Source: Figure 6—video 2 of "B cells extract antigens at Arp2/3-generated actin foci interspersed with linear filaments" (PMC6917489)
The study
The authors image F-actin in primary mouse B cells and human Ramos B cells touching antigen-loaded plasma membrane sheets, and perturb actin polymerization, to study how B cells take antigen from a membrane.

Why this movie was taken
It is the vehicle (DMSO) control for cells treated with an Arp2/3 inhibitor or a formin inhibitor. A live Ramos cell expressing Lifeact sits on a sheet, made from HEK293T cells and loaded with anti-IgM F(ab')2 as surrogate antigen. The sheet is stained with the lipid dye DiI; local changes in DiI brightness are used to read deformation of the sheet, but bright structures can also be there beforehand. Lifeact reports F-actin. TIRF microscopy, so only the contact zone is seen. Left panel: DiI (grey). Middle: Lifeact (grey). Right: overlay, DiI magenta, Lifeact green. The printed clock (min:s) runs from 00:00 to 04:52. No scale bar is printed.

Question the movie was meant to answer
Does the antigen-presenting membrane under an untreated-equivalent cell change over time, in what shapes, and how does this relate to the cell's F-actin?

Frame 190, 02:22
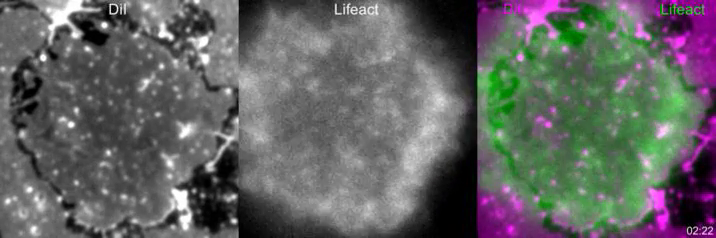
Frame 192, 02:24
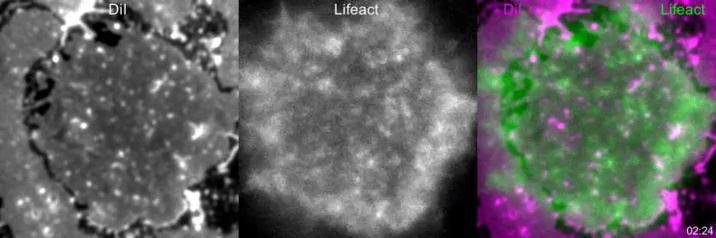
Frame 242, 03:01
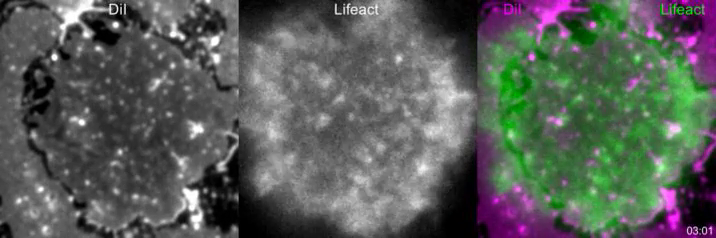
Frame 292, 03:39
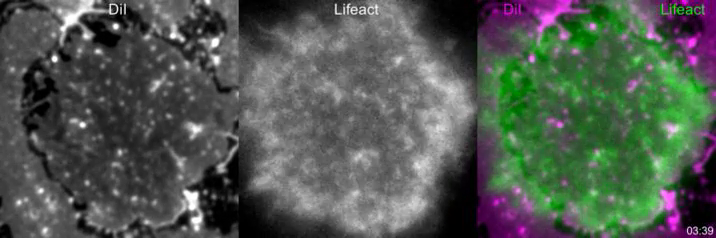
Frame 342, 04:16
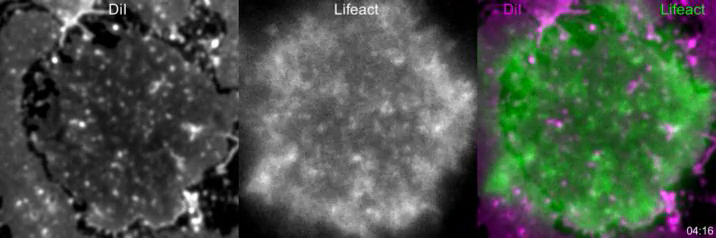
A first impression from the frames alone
The sheet tears in abrupt steps beneath the cell and a thinning bridge snaps and collapses. Seen in frames: a gap opens at about 01:53, another lengthens at about 02:20, and the membrane bridge between gaps thins, breaks by about 03:48 and collapses to a remnant. Gap edges outside the cell hold still, and Lifeact covers the gaps. Inference: stepwise opening separated by quiet periods resembles failure of a membrane held under load at attachment points, which would make the gaps a crude force reporter. Spontaneous retraction of a damaged sheet remains possible.

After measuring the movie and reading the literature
Membrane under a B cell sometimes tears suddenly
Under one live B cell, holes in the antigen-carrying membrane sheet grew for minutes, two patches opened within about three seconds and one strand between holes snapped, but whether the cell's pulling caused this was not tested.

No movie shows a sheet without a cell, or a DiI sheet with myosin blocked, so the cause of the tearing is untested. What follows rests mainly on one cell.

The membrane sheet under this control B cell does tear. Of nine patches where new gap appears, two open abruptly, one opens over a few seconds and six mostly grow slowly or in small increments. Beside a bright bead a faint notch widens into a gap at frames 149-155. At frame 188 a neighbouring gap lengthens in one image: DiI in a 91-pixel patch falls from 72 to 27. At frames 361-363 a gap not on the first list opens at the lower right. One bridge between gaps lets go at its outer end at frames 300-302, retracts and shrinks to a bright remnant. Images are shown in pairs, so nothing faster than about 1.5 s can be resolved. 'Abrupt steps' therefore describes the minority of events, and some steps in the area curve are probably flicker.

In this movie the openings are under the cell: 172 of 1949 edge pixels, against none of 252 beside it. A looser measure gives 182 of 1728 against 5 of 545. The SMIFH2 movie agrees (8.1 vs 2.7%) and its tearing is plain by eye. Video 1 and the CK666 movie agree only with the stricter measure, and the looser one shows no difference. With one cell per condition the inhibitors cannot be compared.

The bridge's retraction shows it carried some tension. But sheet next to the frame-188 tear moved 0.4 px or less as it opened, although one landmark earlier moved 1.7 px inward and others up to 2 px by the end. Lifeact at a spot before it opens is no different from random times (P = 0.36). Slow loading by the cell would fit; so would peeling of a sheet already damaged by sonication. Lifting out of the TIRF layer is less likely because gaps merge and do not heal here, but the missing DiI could not be traced.

Figure 6G shows the gaps without comment, and the paper measures only spots, tubules and ridges. The Methods expect exposed glass. The nearest paper I opened describes pinned supported bilayers rupturing on their own, with threads left between holes. What remains new is the setting, a B cell on a cell-derived sheet. Two key earlier B cell papers could not be opened. This is a useful caution for reading DiI sheets, and not yet a force reporter.

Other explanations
1) Spontaneous retraction or peeling of a damaged sheet, no cell force needed (about 25%). For: gaps exist from the start, almost no sheet displacement, no actin trigger, pinned bilayers rupture on their own. Against: 0/252 off-cell edge px opened in this movie, but that edge is short and the SMIFH2 movie has 44/1620 off-cell openings.
2) Sheet lifted out of the TIRF layer or taken up by the cell rather than torn (about 14%). For: about 5300 units of DiI vanish without a bright rim, the ring even darkens from 82 to 73. Against: gaps become as dark as old gaps, merge with them, do not heal in this movie (0 px), and a bridge between them snaps. Lipid dispersing in the sheet would be invisible too.
3) Light damage weakening the sheet (about 7%). For: DiI bleaches strongly. Against: lit sheet beside the cell does not tear.
4) Display clipping, flicker or drift (about 4%). Explains part of the area curve and some steps, not the openings visible in raw frames.

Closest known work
Nearest opened: PMC5102442, modelling and images of supported double bilayers in which pinned sites nucleate rupture and leave threads between holes; it cites Gozen 2010 'Fractal avalanche ruptures in biological membranes' (not opened). Same: rupture of a pinned supported membrane with threads left. Differs: pure lipid, spontaneous, no cell. What is left as new: only that such failure is seen under a B cell on a cell-derived sheet.
PMC6917489 (source, opened): reports pulling on this sheet, not tearing.
PMC12107191 (opened): B cell forces on bilayers of different mobility; the passages found concern DNA duplex rupture, not membrane tearing.
PMC5986709 (opening only): myosin IIa and extraction of membrane antigen.
Natkanski 2013 (PMC3713314) and Spillane & Tolar 2017 (PMC5223605) could not be opened and may mention tearing.

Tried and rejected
Local actin trigger: no change found. Recoil of the surrounding sheet at the burst: none above 0.4 px. DiI conservation at the burst: not decisive. First inside/outside test: counted debris as sheet and gave no difference in videos 1 and 3; replaced, but both are reported. Area-step detector: not relied on, since steps coincide across regions. Comparison between inhibitors: not made, one cell each. Video 11: antigen label gave no usable sheet-tear measure. Not run: a statistical test of stepwise against smooth opening.

